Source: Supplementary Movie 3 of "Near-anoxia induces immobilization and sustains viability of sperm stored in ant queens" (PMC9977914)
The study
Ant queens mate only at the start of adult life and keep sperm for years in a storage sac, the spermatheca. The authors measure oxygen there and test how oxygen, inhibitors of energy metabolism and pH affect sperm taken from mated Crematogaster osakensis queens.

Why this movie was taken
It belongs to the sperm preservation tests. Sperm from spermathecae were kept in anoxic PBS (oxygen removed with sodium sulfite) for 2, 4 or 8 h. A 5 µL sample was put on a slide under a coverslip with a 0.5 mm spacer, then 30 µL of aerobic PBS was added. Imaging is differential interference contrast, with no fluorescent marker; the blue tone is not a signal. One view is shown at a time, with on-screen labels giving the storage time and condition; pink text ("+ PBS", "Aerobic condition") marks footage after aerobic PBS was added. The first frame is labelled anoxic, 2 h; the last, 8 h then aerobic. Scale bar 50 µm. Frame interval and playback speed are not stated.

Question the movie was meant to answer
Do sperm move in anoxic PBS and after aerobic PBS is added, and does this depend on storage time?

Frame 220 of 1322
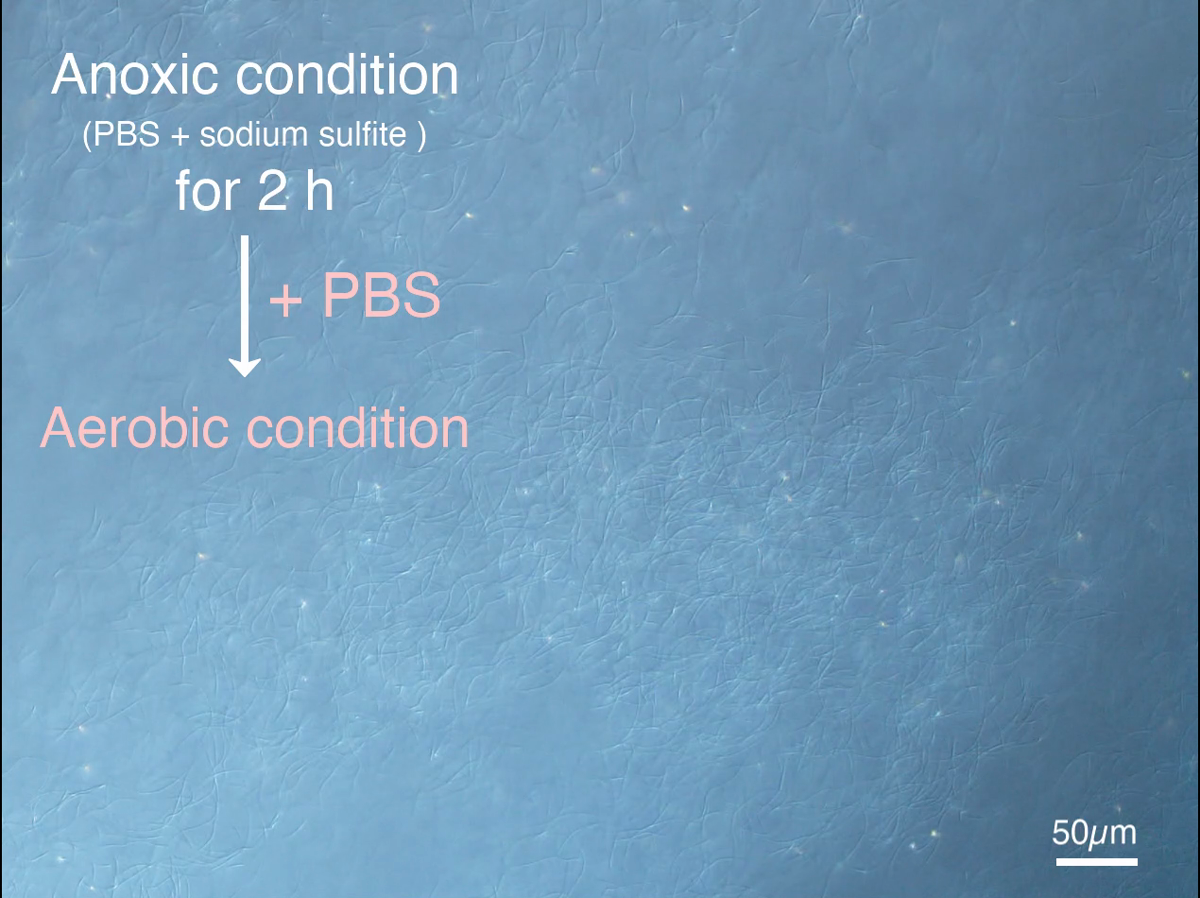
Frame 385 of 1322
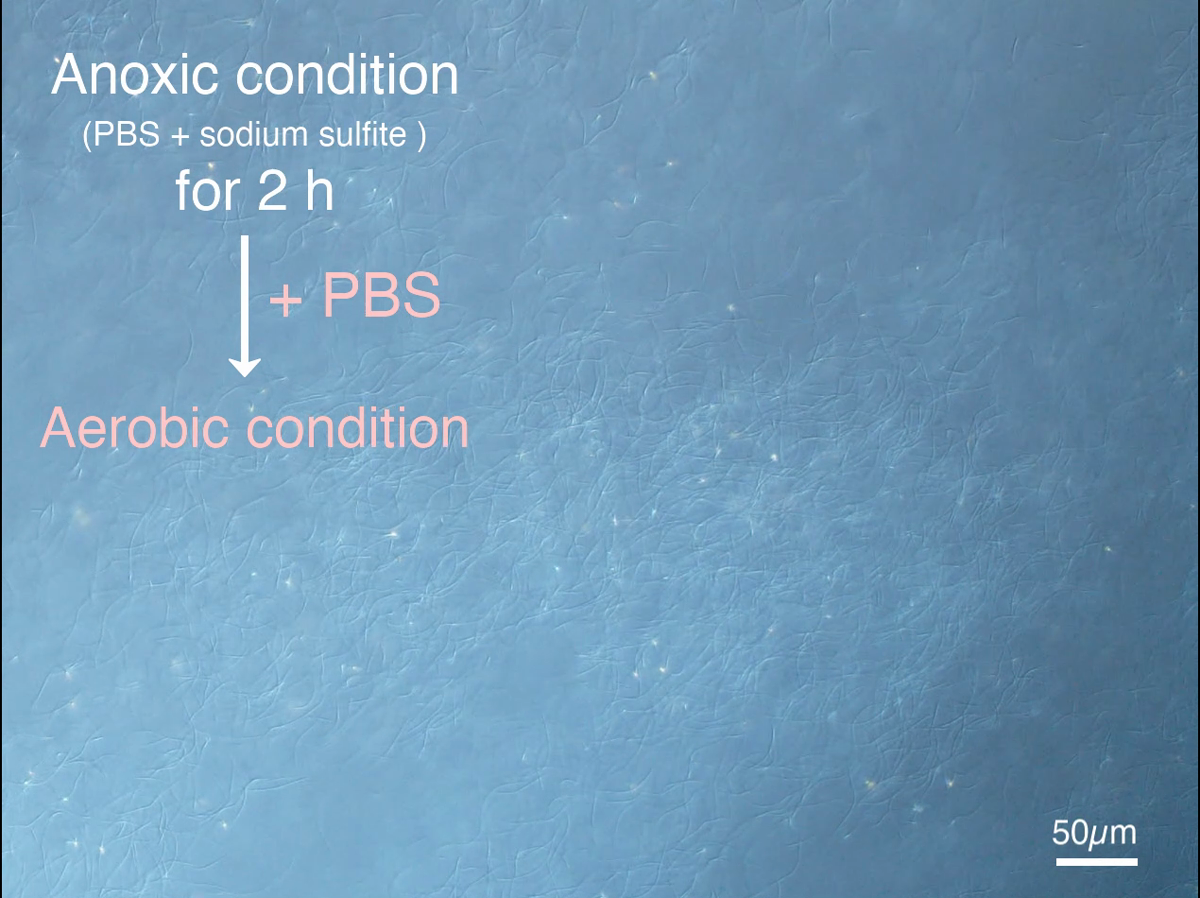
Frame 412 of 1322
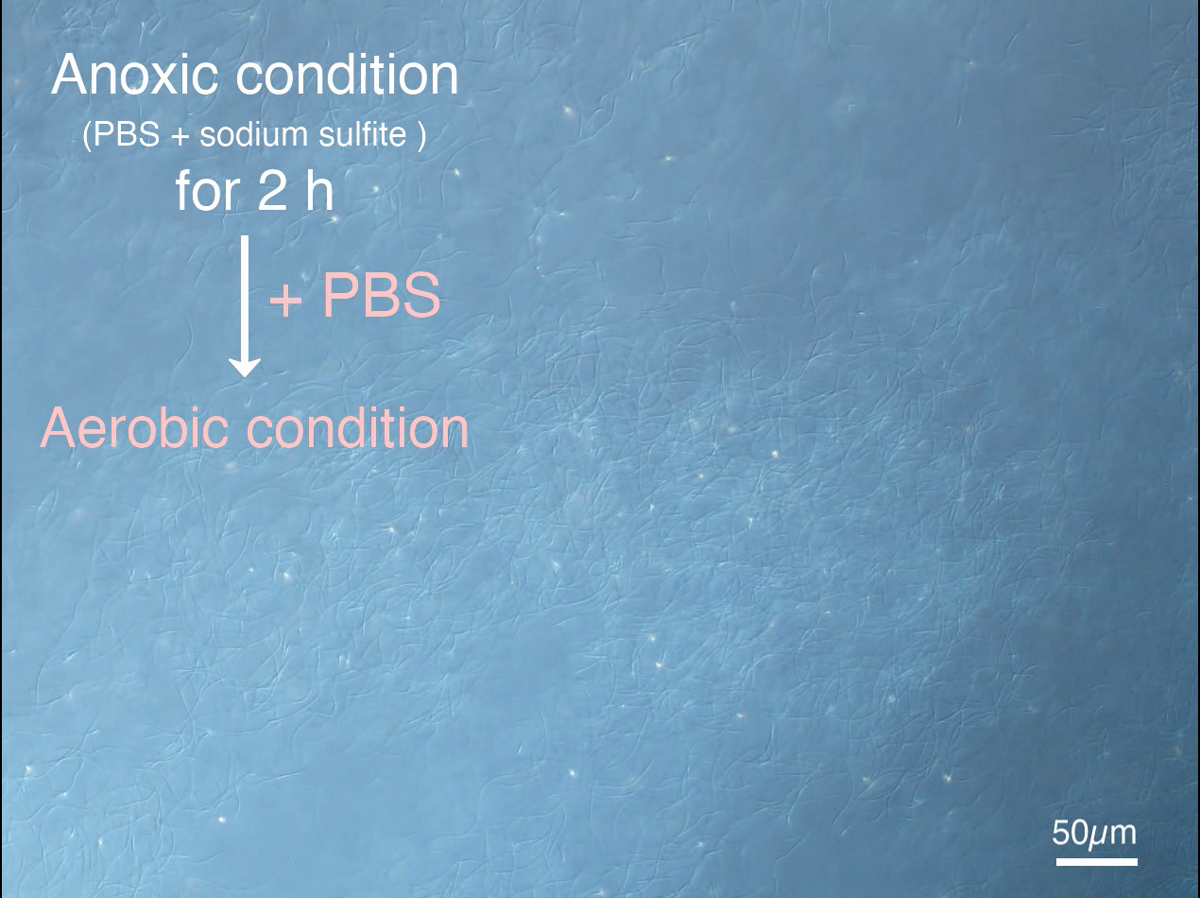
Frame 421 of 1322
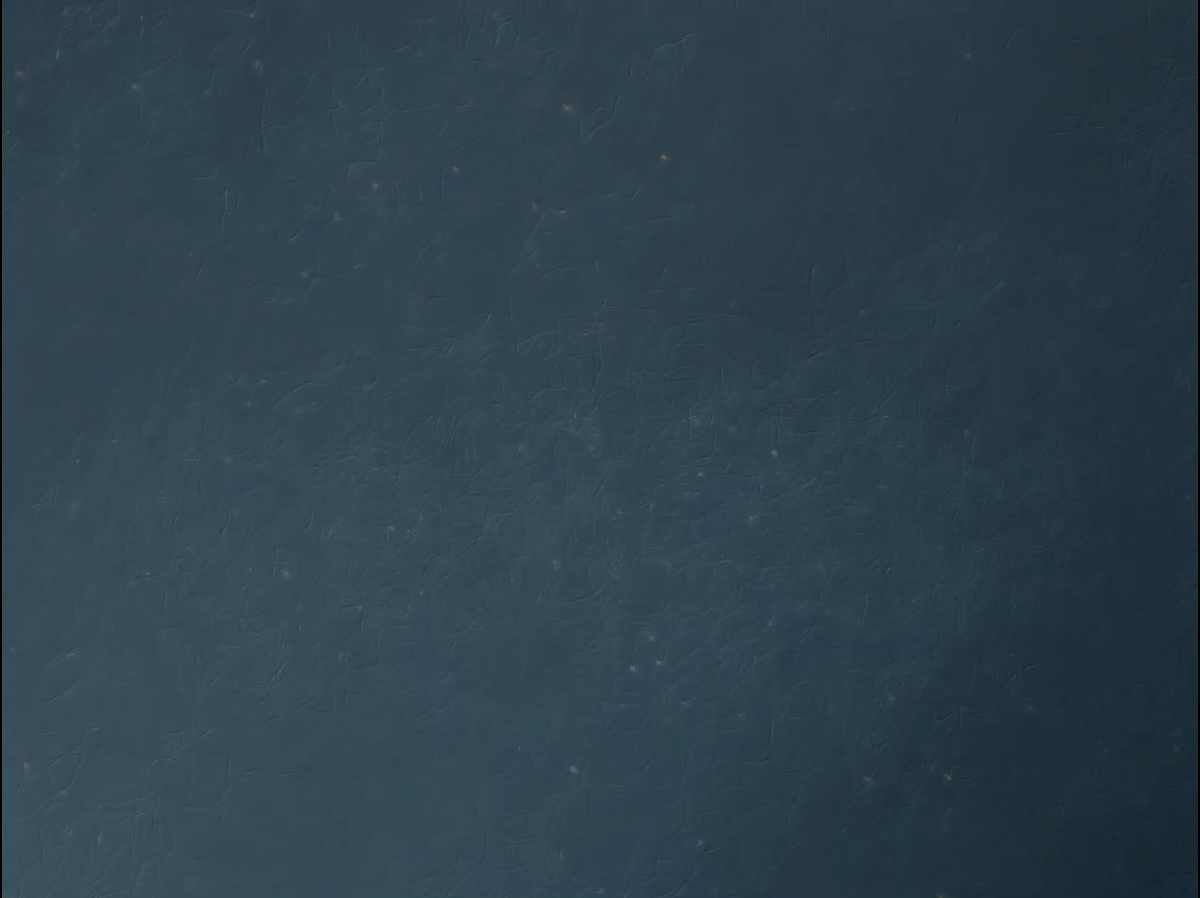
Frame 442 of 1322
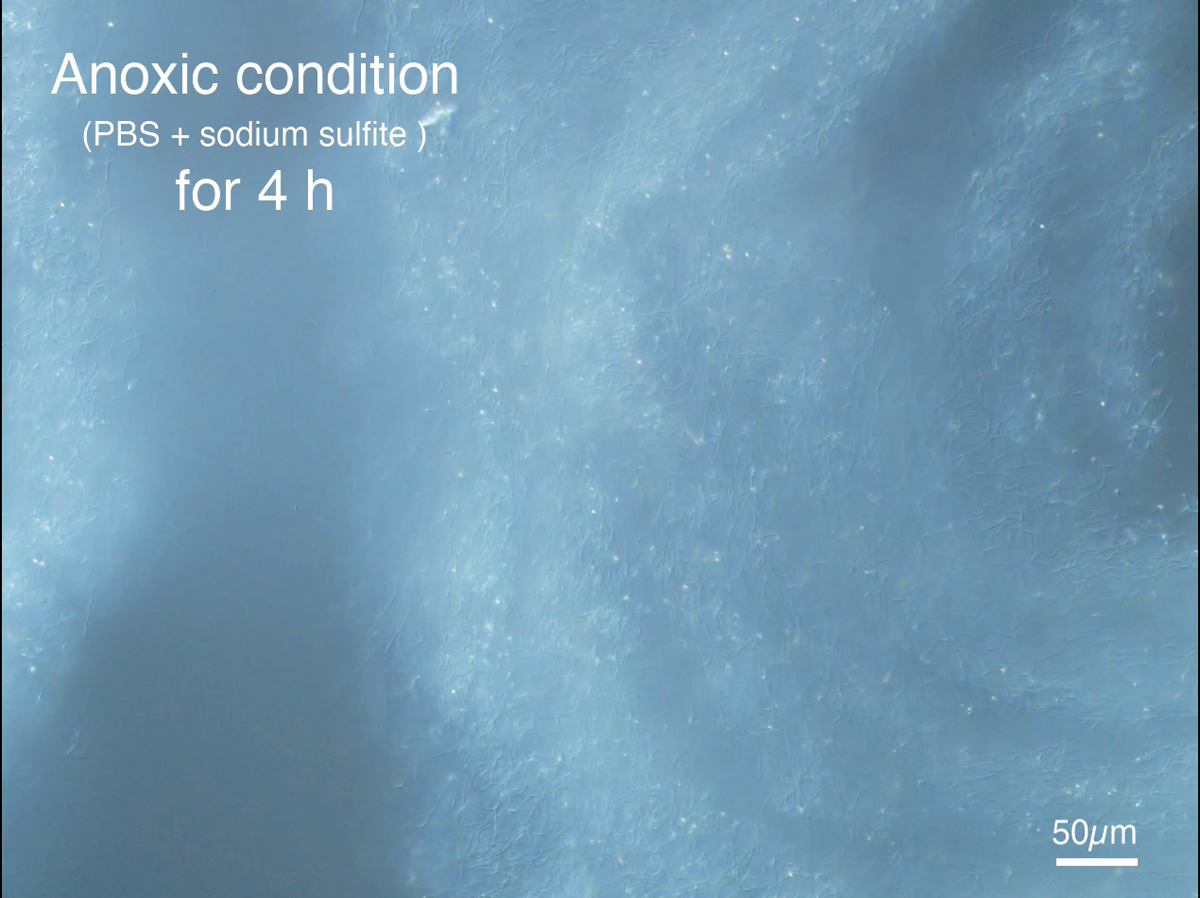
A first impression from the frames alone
Ability to restart after anoxia appears to be lost between 2 h and 4 h while tails still look intact. In the frames, the 2 h sperm redraw many tail curves and crossings after aerobic PBS while nearby specks drift only slowly. The 4 h sperm are carried along with their bends and speck spacing kept, and the 8 h field agrees. A queen keeps sperm usable for years, so a loss within hours suggests (inference) that something in the spermatheca protects sperm in low oxygen and plain PBS lacks it. Exhausted fuel, failed ion gradients, sulfite damage or incomplete return of oxygen would all look alike here. The movie was designed to test storage time, so the abruptness and the contrast with natural storage are the interesting parts.

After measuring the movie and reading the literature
Ant sperm stop restarting after hours without oxygen
Sperm from an ant queen move again when aerated fluid is added after 2 hours without oxygen but show no widespread movement after 4 hours, in one filmed field each; the authors already state this result in their abstract.

Ant sperm held without oxygen lie still, and the movie asks whether aerated PBS can wake them. The first reader saw waking after 2 h and none after 4 h. The pixels agree, for one field at each time.

What cannot be tested here comes first: cause, sharpness, spermathecal protection and variation between queens.

Flow carries the sperm, so raw differencing fails. Letting each tile shift to its best match, correlation over 24 file frames is 0.58 at 2 h after aerobic PBS, against 0.86 before; at 4 h it is 0.85-0.87 against 0.85, with 0 of 258 tiles below 0.7. A second test with finer warping finds change in 30-38% of textured area at 2 h and 0-0.2% at 4 h, like the anoxic clips. Drift is twice as fast at 4 h, so drift cannot explain the contrast. Pasted patches of real movement were found in 61 of 104 trials at 4 h, so widespread movement would be seen but rare movers could be missed.

Some measurements go against a clean account. At 8 h, 6-13% of the area changes after PBS, more than in the 8 h anoxic clip (1.4-4.8%) and overlapping a motile control (6-7%). By eye the focused 8 h tails superimpose and the flagged areas are mostly faint, blurred or drifting, but the measurement alone does not settle 8 h. The tile cut-off is also insensitive in the motile aerobic controls (9-10% of tiles).

The interpretation is partly supported. The paper reports n = 3, with very few motile at 4 h and none from 8 h, and about 70-83% of sperm alive after 6 h of anoxia (Fig. 7a). Loss of function before death is therefore likely, on the paper's data more than on this movie. 'Abrupt' is not shown. ATP and membrane potential were measured only after minutes, and the sulfite control is immediate (Fig. 2), leaving fuel, ions, time in PBS and sulfite harm open.

All seven figures and the supplement were opened. The abstract states the 2 h versus 4 h difference and concludes that factors besides anoxia are needed; the Discussion names ions, metabolites and proteins. The honey bee study PMC5238380 makes missing metabolites plausible without testing restart. Six searches showed no other timed restart test in ants.

Verdict: a real observation that is the authors' own stated conclusion; nothing beyond a drift-corrected measurement is new.

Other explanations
1. Exhausted internal fuel or metabolites in plain PBS (about 35%). For: PBS holds no substrate; the authors infer an endogenous fuel; mitochondrial inhibitors reduce motility, only FCCP significantly (Fig. 3). Against: never measured at 4 h; glycolysis inhibitors did not stop motility.
2. Sulfite harm over hours (about 20%). For: no hours-long sulfite-only motility control. Against: pre-stood sulfite PBS gives full motility (Fig. 2, n = 8), but scored within 2 min and possibly oxidised; viability stays high at 6 h.
3. Ion, axonemal or mitochondrial change, or time in plain PBS irrespective of oxygen (about 17%). For: aerobic viability also falls by 6 h (Fig. 7a). Against: no measurement. pH 7.1 or 8.6 did not stop motility (Fig. 6c), but only in the short term.
4. Incomplete oxygen return (about 10%). For: not reported; by stoichiometry (inference) carried-over sulfite could consume more oxygen than the PBS supplies. Against: the same volumes restart 2 h sperm, and longer storage should leave less sulfite.
5. Sample or field difference (about 8%). For: 1 field per time here. Against: paper's n = 3 and consistent series.
6. Death (about 7%). Against: Fig. 7a.
7. Drift or contrast artefact (<3% for 2 h versus 4 h). Against: checks.

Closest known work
Nearest, opened: PMC9977914 (the source): same finding, same movie, same inference that other factors are needed. What is left as new: nothing beyond a drift-corrected measurement of one field per time. Also opened at selected passages: PMC5238380, honey bee sperm use glyceraldehyde-3-phosphate without oxygen and the spermatheca is low in oxygen; different species, no timed anoxia-restart test in the passages read. Not opened, abstract openings only: PMC7683436 (honey bee spermathecal metabolites), PMC5134051 (Acromyrmex tract secretions raise motility by at least 50%; not after anoxia), PMC5519678 (C. osakensis spermathecal genes).

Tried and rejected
Raw frame difference rejected: drift makes 4 h as high as 2 h. Drift, duplicate frames and splices rejected as the cause of the 2 h versus 4 h contrast. The 2% changed area at 4 h in a check was text: with the text region excluded it is 0-0.2%. Search for a moving minority at 4 h: 1-3 tiny patches per pair, no more than a spike-in sensitivity of 61 of 104 could resolve, so the paper's 'very few' is neither confirmed nor excluded. My earlier claim that 8 h measurably equals 8 h anoxic is withdrawn: the warp test gives 6-13% against 1.4-4.8%. Movie 2 '+PBS' looked weak by tile ratio (0.94) but is clear by warp test (24-32%); beating and translation are not separated there. A check timed out and a check was cut short; a check replaces both.

